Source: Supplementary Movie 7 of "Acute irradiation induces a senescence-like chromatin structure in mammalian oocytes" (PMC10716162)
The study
The authors use live imaging, superresolution microscopy and RNA sequencing to ask how acute γ-irradiation and ageing affect large-scale chromatin organization in mouse oocytes.

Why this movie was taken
It is the irradiated case, to be compared with non-irradiated young oocytes. A young germinal-vesicle oocyte of the SN type (chromatin surrounding the nucleolus, transcription off), held in arrest with milrinone, received 5 Gy. Green: TALE-mClover on major satellite DNA, marking chromocenters (clusters of pericentric heterochromatin); red: histone H2B-RFP, all chromatin; overlap looks yellow. Top: confocal composite, 40x. Middle: 3D box with three tracked chromocenters and their trajectories. Bottom: graph of speed (dashed, left axis, µm/s) and cumulative path length (continuous, right axis, µm). In the lower two panels red, green and blue identify individual chromocenters, not fluorophores. Images every 5 min for 5 h, starting 30 min after irradiation; the graph axis runs 0:00 to 5:00 (h:min). No scale bar.

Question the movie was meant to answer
How do chromocenters move, and how fast and how far, in an SN oocyte after irradiation?

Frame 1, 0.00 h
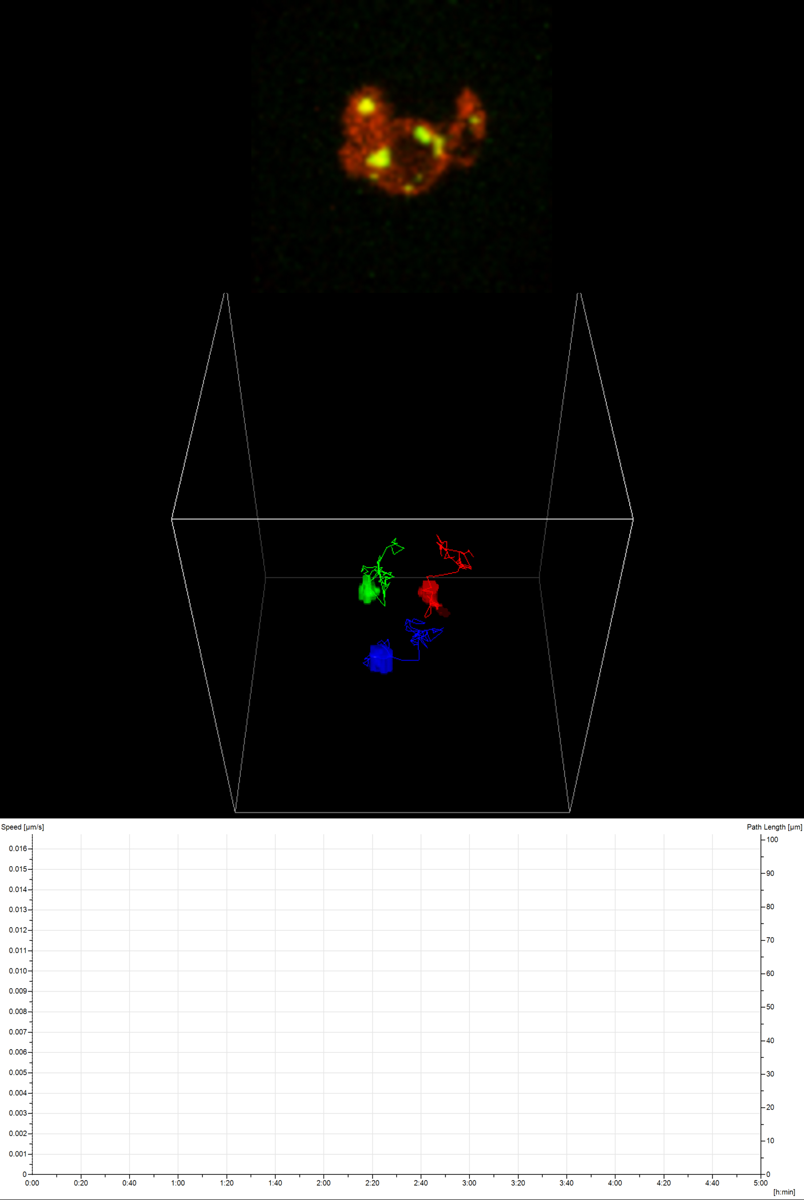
This is the nucleus of a fully grown oocyte in meiotic prophase arrest: milrinone blocks PDE3A, so cAMP stays high, CDK1 stays low and the nuclear envelope remains intact. In the SN state, transcription is off and chromatin condenses around the nucleolus. H2B-RFP shows that shell around a chromatin-poor nucleolar interior, with two lobes of chromatin reaching out into the nucleoplasm. The TALE probe marks major satellite DNA, and its bright foci are chromocenters, where pericentric heterochromatin from several chromosomes clusters. Most sit on the nucleolar rim, and one large focus lies out in a lobe, so the chromocenters may differ in how tightly the nucleolus holds them.

The experiment asks how freely these clusters move after 5 Gy, which should have broken DNA throughout the genome. Breaks could loosen chromatin or alter its tethering, but cytoskeletal forces could also move it, since in mouse oocytes actin-driven cytoplasmic stirring agitates the nucleus and its contents (PMC9424315). Drift or rotation of the whole nucleus is a third possibility.

Thirty minutes after irradiation, SN architecture is still recognisable, with no gross dispersal or fragmentation. The graph is empty, so the tracks already drawn probably preview the full recording; the compact bodies on them are the chromocenters themselves, and nothing yet shows in which order the tracks were travelled.

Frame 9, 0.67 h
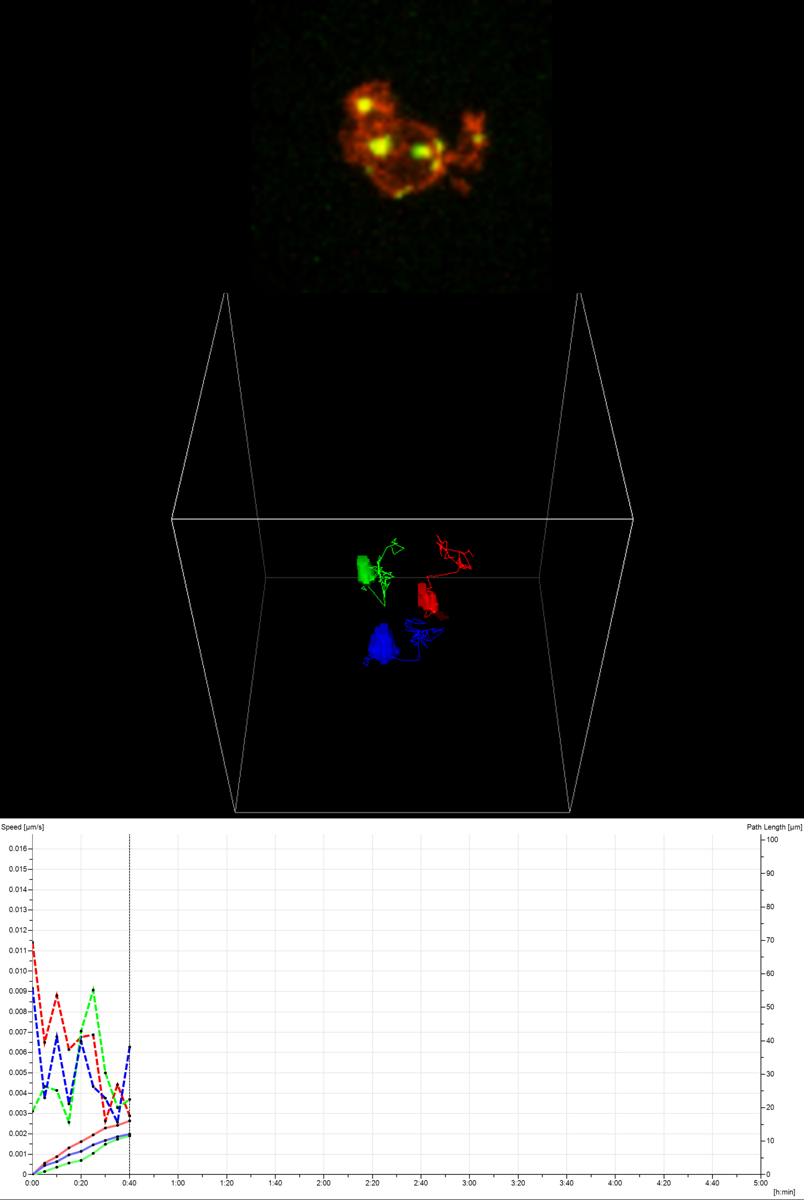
The chromocenters are restless but stay local while the SN chromatin shell holds together. In the first 10 min the whole unit sinks away from the lobed side and then swings back, so part of the motion is shared. Over 40 min the lower-rim focus ends about 2 µm nearer the bulky lobe and the upper-rim focus about 2.5 µm the opposite way, whereas the bulky-lobe focus ends almost where it began. A shell that turns or tilts would fit, and so would foci sliding over the nucleolus. The thinner lobe has changed shape.

The tracked chromocenters log about 11 to 16 µm of path with much smaller net displacement, so most steps are back and forth. Each plotted speed describes the following 5-min step, because path is zero at 0:00 while speed is already high. Speeds range from about 0.0025 to 0.0115 µm/s. For the green- and blue-coded tracks, the bulky-lobe and lower-rim foci visibly cover most of the plotted path, so this is real motion rather than noise. The red-coded one starts fastest and slows to about 0.003, but its first steps exceed the visible shift of the upper-rim focus (3.4 against 1.9 µm in the first) while its body trails into the small foci beside it, so part of that speed is probably segmentation. Red and blue rise and fall together early on, while green is out of step until about 20 min and peaks near 0.009 at 25 min, so local forces or tethering may differ too. Without the control, none of this can be assigned to irradiation.

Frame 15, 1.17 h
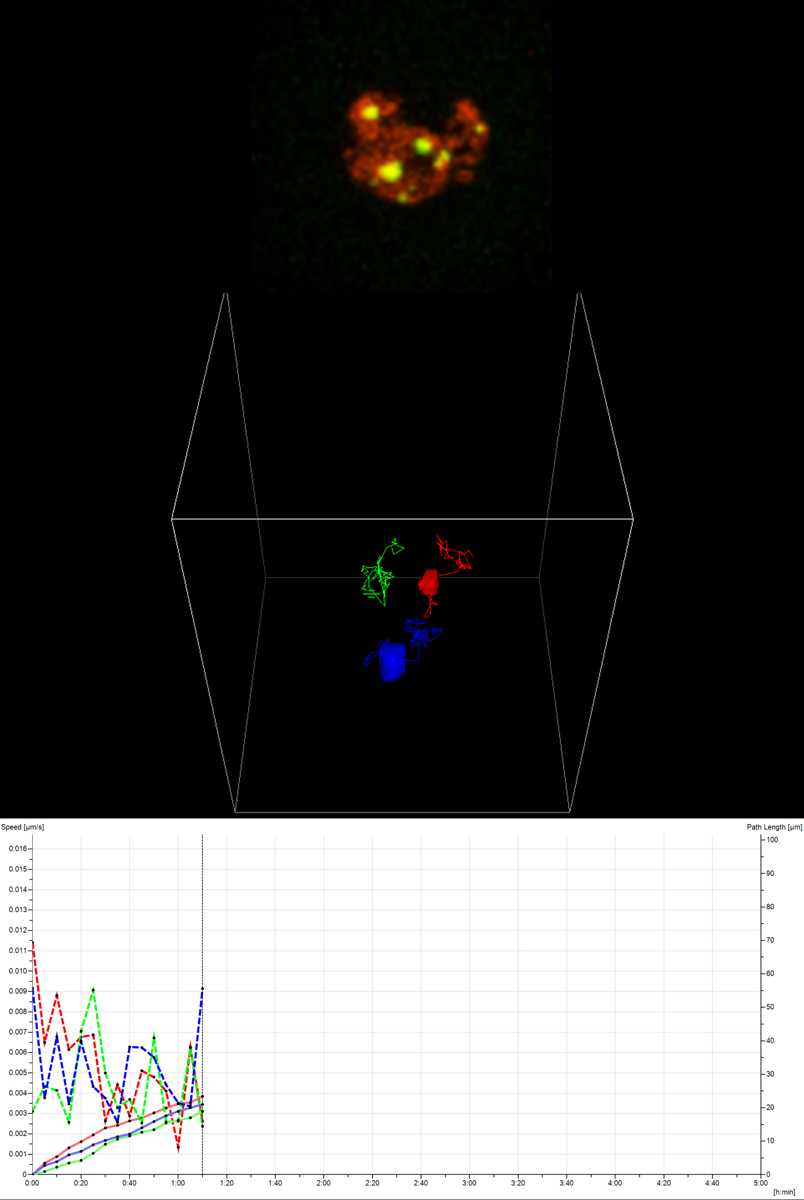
The chromocenters keep moving, and one rim cluster now makes a directed shift. The lower-rim focus travels about 4 µm over or with the nucleolar surface, away from the bulky lobe, while the upper-rim focus returns only about 1 µm and the bulky-lobe focus shifts about 1.5 µm. Unequal displacements argue against pure drift or in-plane rotation; local sliding, or the nucleolus rolling beneath its chromatin, would fit. The H2B-marked nucleolar outline also becomes mottled inside, probably because more of the chromatin shell lies across the nucleolus in this view rather than because chromatin has entered it.

The shifting focus is probably the blue-coded one, which runs at about 0.006 µm/s from 0:40 to 0:55 and slows to 0.0035 by 1:05; its rise to 0.009 at 1:10 describes a step not yet seen. Red- and green-coded speeds peak together near 0.006 for the step from 1:05, but the upper-rim and bulky-lobe foci cover well under half of those 1.9 µm in plane, so the shared peak may be axial motion or tracking error. Paths reach roughly 18–23 µm. The green-coded body almost disappears from the reconstruction although all large foci persist, so this is probably a segmentation gap, which would also disturb green's last step.

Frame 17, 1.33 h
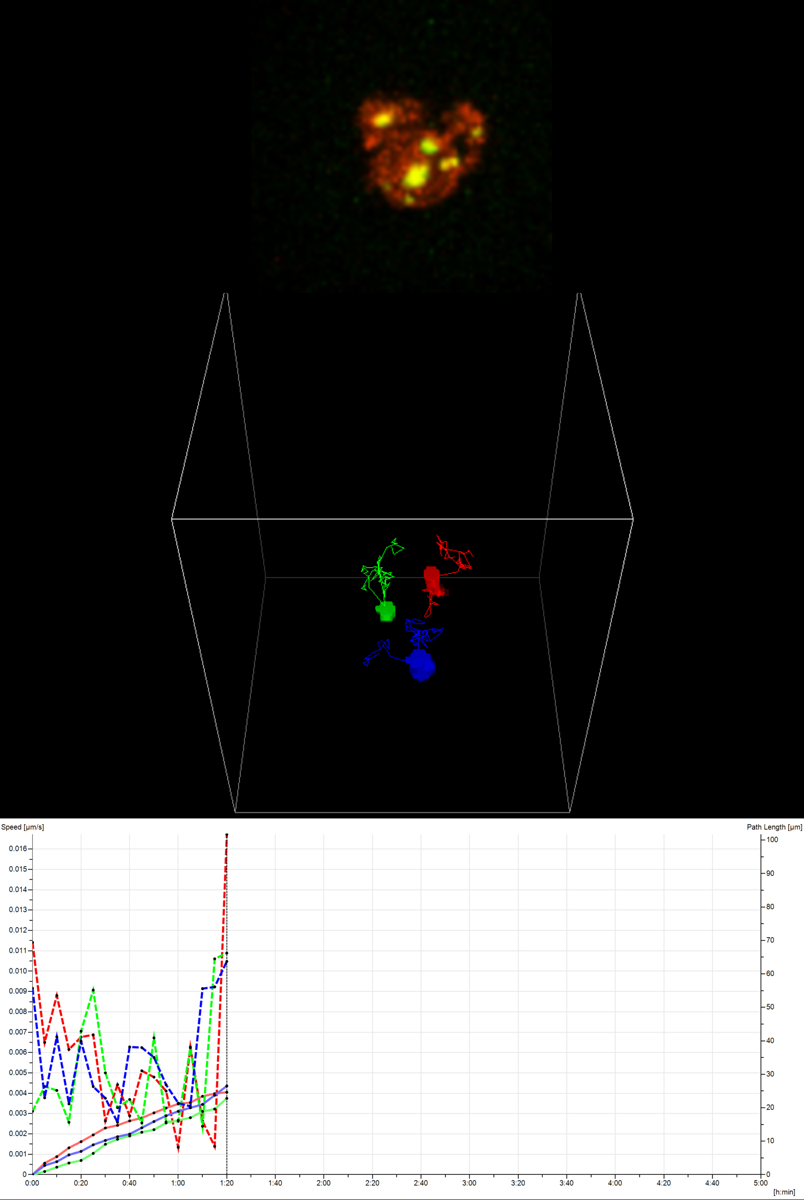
The chromocenters on the same side of the nucleus now move together. The large lower rim focus (blue-coded) keeps travelling across the nucleolus toward the thinner lobe, about 4 µm in two steps, and the focus in the bulky lobe follows it by about half as much. The upper rim focus shifts least, under 1 µm, and a small focus on the nucleolar base hardly moves net. The two lobes also draw closer and the H2B outline narrows. This shared direction with unequal displacement suggests the chromatin-nucleolus unit is rolling or deforming, perhaps driven by cytoskeletal forces on the nucleus, with local sliding still possible.

Blue moves at about 0.009 µm/s in both steps, most of it visible in plane, while red is nearly stalled in the second (~0.0014), as the upper-rim focus is. Green accelerates in that second step (~0.0106, or 3.2 µm), but the bulky-lobe focus shows less than half of this in plane, so the rest is axial movement or error from its changing body. Paths reach about 23–26 µm. Red's 0.0167 spike concerns a step not yet seen. Green's body has returned, supporting a segmentation gap.

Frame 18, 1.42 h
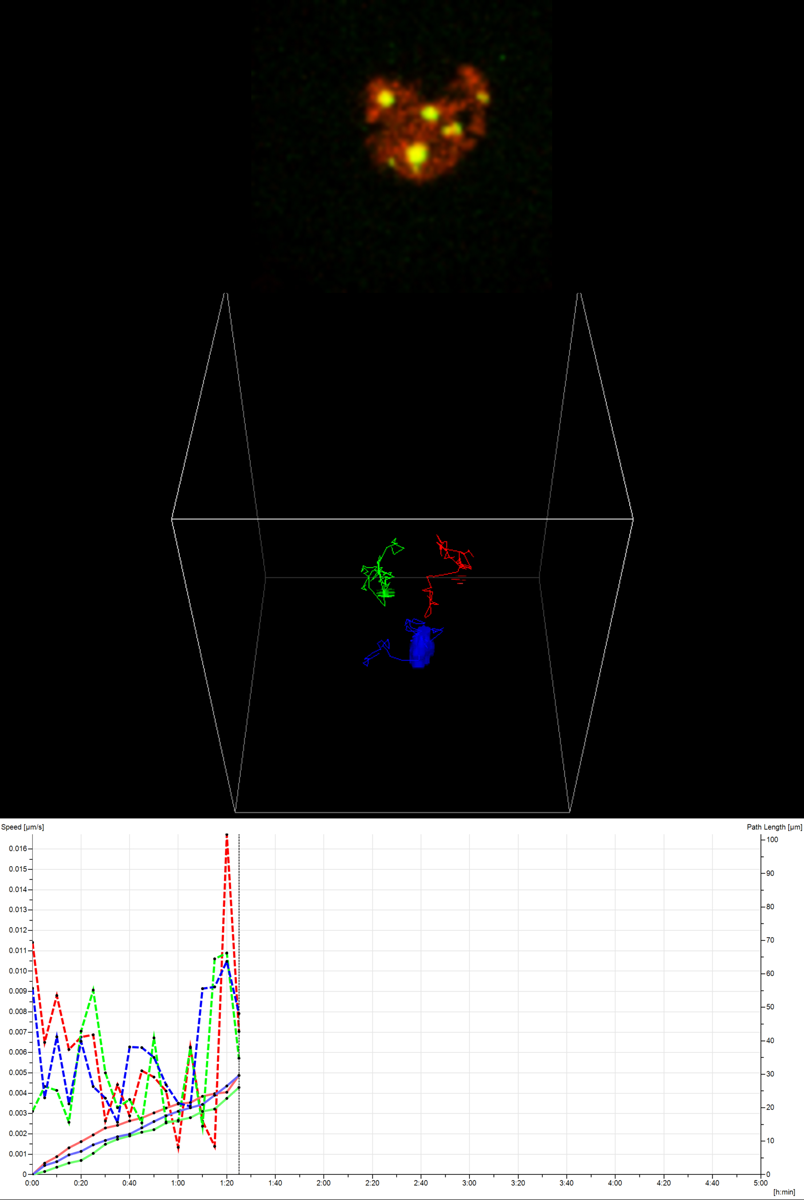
The whole chromatin-nucleolus unit moves in this step. All the large chromocenters and the H2B-marked outline shift the same way, toward the side bearing the lobes, and SN organisation survives. The unit may be travelling inside the nucleus, the nucleus may be pushed by the cytoskeleton, or the oocyte or stage may have drifted; neither envelope nor cytoplasm is labelled to tell. The shift is uneven: foci on the thin-lobe side and the upper rim focus move about 5 µm, half again as far as the 3.2 µm of those in the bulky lobe and on the lower rim, so rotation or deformation accompanies the translation.

Green and blue at about 0.0105 µm/s cover just over 3 µm each, in agreement with their foci, bringing paths to roughly 26–30 µm. This burst therefore mostly measures shared transport, not independent chromocenter mobility. Red's 0.0167 µm/s needs care. Its 5 µm equals what the upper-rim focus really travels, but in the reconstruction the red track leaps sideways, and its remnant now lies over the pair of small rim foci beside the upper-rim chromocenter, toward the thin lobe. The tracker has probably switched chromocenters, so the match in size would be coincidence. Only thin slices of the red and green bodies remain although their foci stay bright, which points to poor segmentation in this frame.

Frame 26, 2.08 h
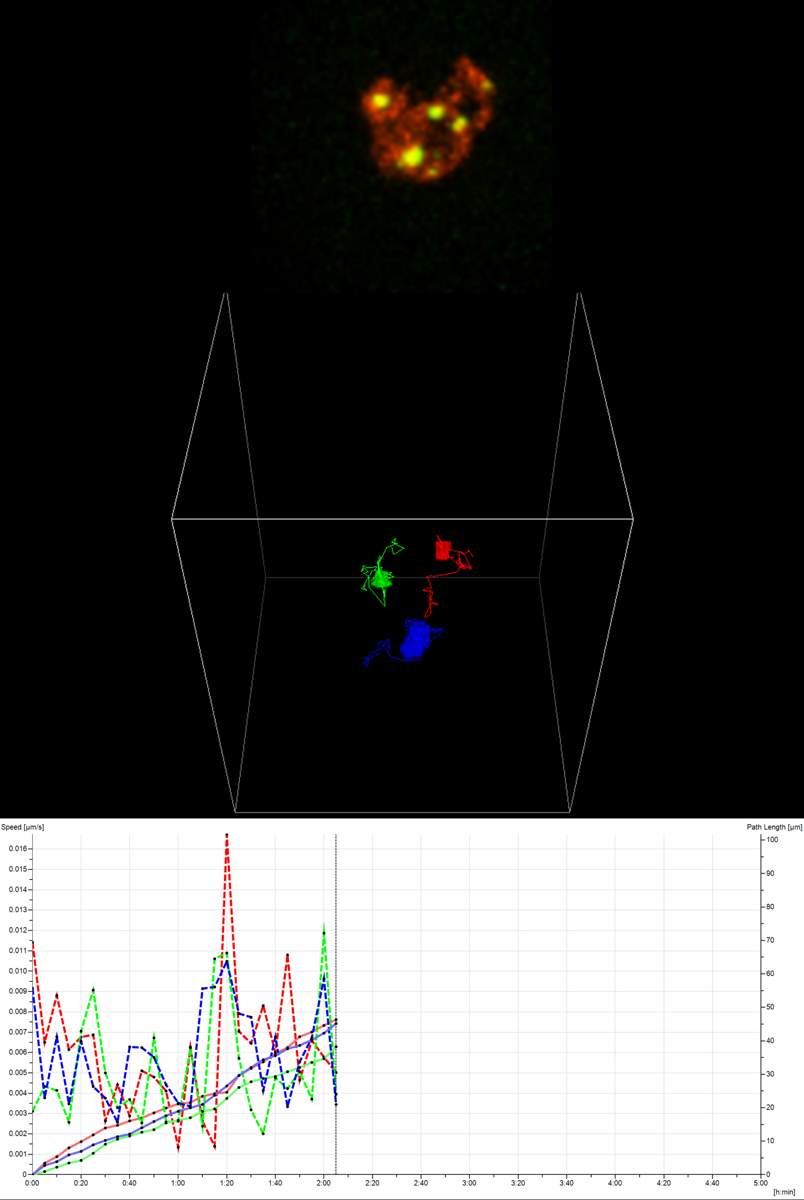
The SN unit stays active without going anywhere new. Over these 40 min the nucleolus and its chromatin shift away from the lobed side, then swing back, most clearly between 2:00 and 2:05, when the large foci move together. Green and blue then cover about 3.6 and 2.9 µm, red only about 1.7, so the motion is shared but again uneven. Reversal argues against steady stage drift; fluctuating cytoskeletal pushing on the nucleus is a plausible driver, though unlabelled here.

Beneath that rocking, the bulky-lobe and upper-rim chromocenters separate from about 7 to 9 µm and the thin lobe extends, reversing its earlier approach to the bulky lobe. Chromatin therefore seems to flex while remaining attached to the nucleolus, although slow tilting could also contribute.

Paths reach about 38–46 µm, adding 12–17 µm with little net displacement, so mobility is not fading. Red's path is unreliable here. Until 1:45 its body lies over the small rim pair, and at 1:50 it is back on the upper-rim focus. The 0.011 µm/s peak plotted at 1:45 equals 3.2 µm, the gap between the two, while the upper-rim focus itself shifts only about 1.3 µm. That peak is a return of the track rather than a leap of chromatin.

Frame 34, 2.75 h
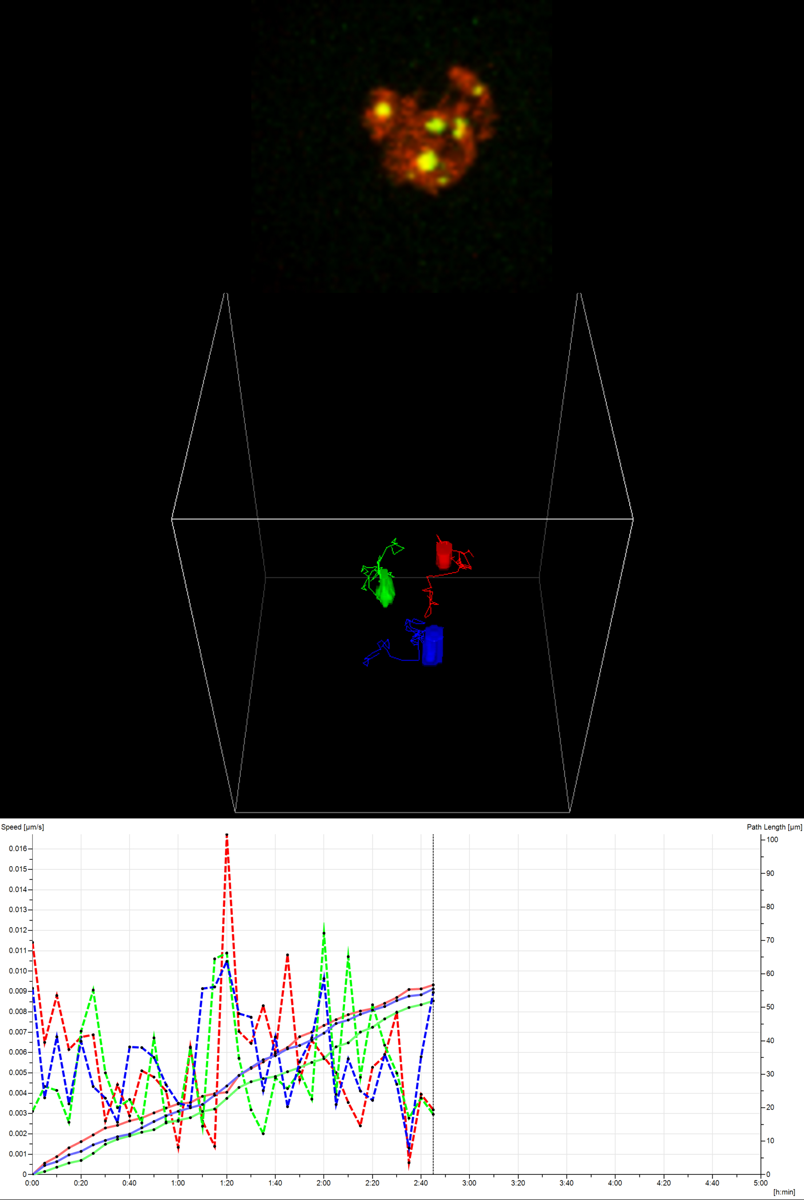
The chromocenters first rock with the chromatin-nucleolus unit, then turn and almost stop together. After about 2:30, the lower-rim focus moves toward the thin-lobe side, the upper-rim focus edges the opposite way and the bulky-lobe focus sinks, as expected if the unit partly rotates. The lower- and upper-rim foci also end up closer together, so tilting or local sliding contributes too. H2B still outlines an intact SN configuration.

At 2:35–2:40, red and blue nearly stall, covering only about 0.15 and 0.4 µm, while green covers about 0.8. A shared driver that briefly weakens would fit, perhaps cytoskeletal pushing, which is unlabelled here. Movement resumes by 2:45, so this is a pause rather than loss of mobility. Such small steps suggest localisation error can be low, making it less likely that noise dominates the paths, now about 52–57 µm. Green's step of about 3.2 µm from 2:10, far larger than red's, still shows unequal motion across the chromatin.

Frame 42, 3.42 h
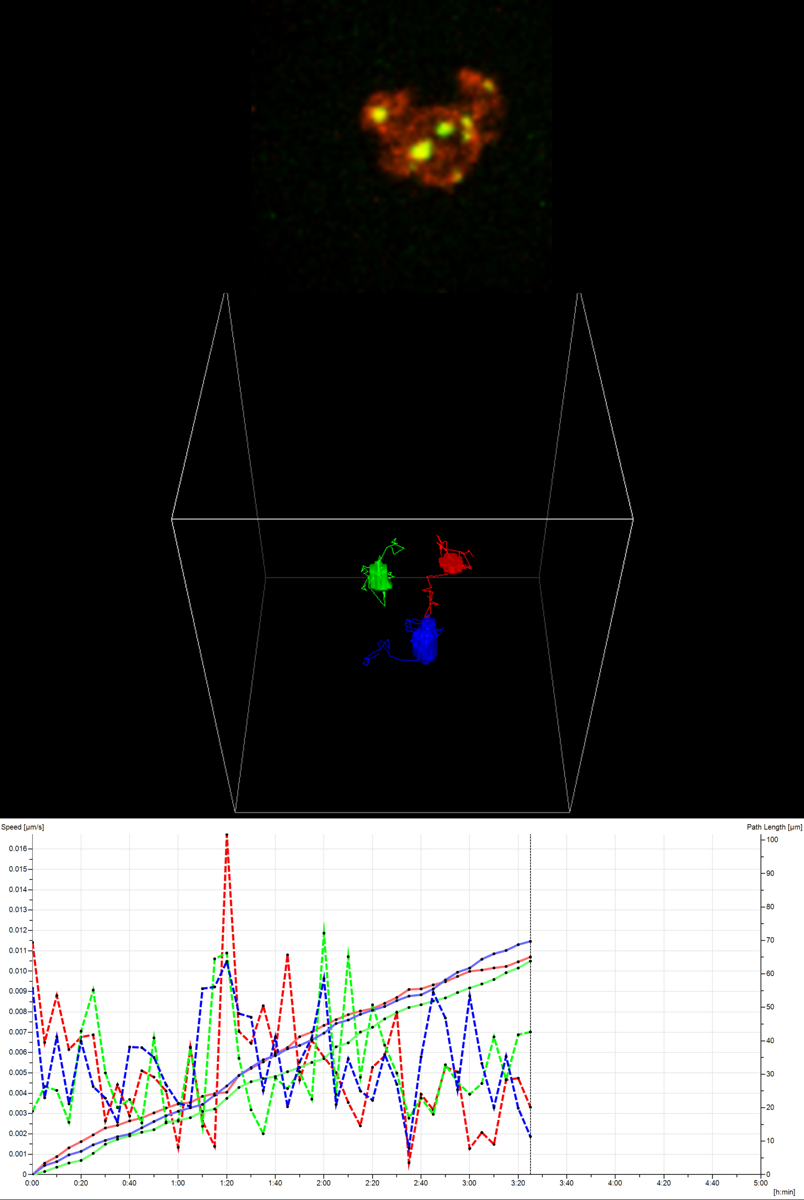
The chromatin-nucleolus unit reverses its partial turn. It first shifts toward the thin-lobe side until about 3:10, with the lobes drawing closer, then returns as the lobes spread apart. On the way the two rim chromocenters nearly meet: the lower-rim focus swings to within about 3 µm of the upper-rim one in plane at 3:05, so their signals touch, and by the end they are about 5 µm apart as two distinct foci. This looks like one passing near the other rather than fusion, and they may lie at different depths. Over the whole interval the lower-rim focus has moved toward the bulky lobe and the upper-rim focus toward the thin lobe, opposite to their earlier motion, while a small focus at the nucleolar base moves against the lower-rim one. Rigid in-plane rotation cannot do that, so the unit is also tilting or flexing, or foci are sliding locally. Fluctuating outside forces on an elastic, tethered unit would probably look like this.

Coupling is looser now: in the step from 3:00, blue covers about 2.7 µm and red only 0.4 µm. Over 40 min blue adds about 14 µm, green 12 and red 8–9, so blue overtakes red, at about 70 versus 65 and 64 µm. H2B still shows an intact SN configuration, so continued mobility has not dispersed the chromatin.

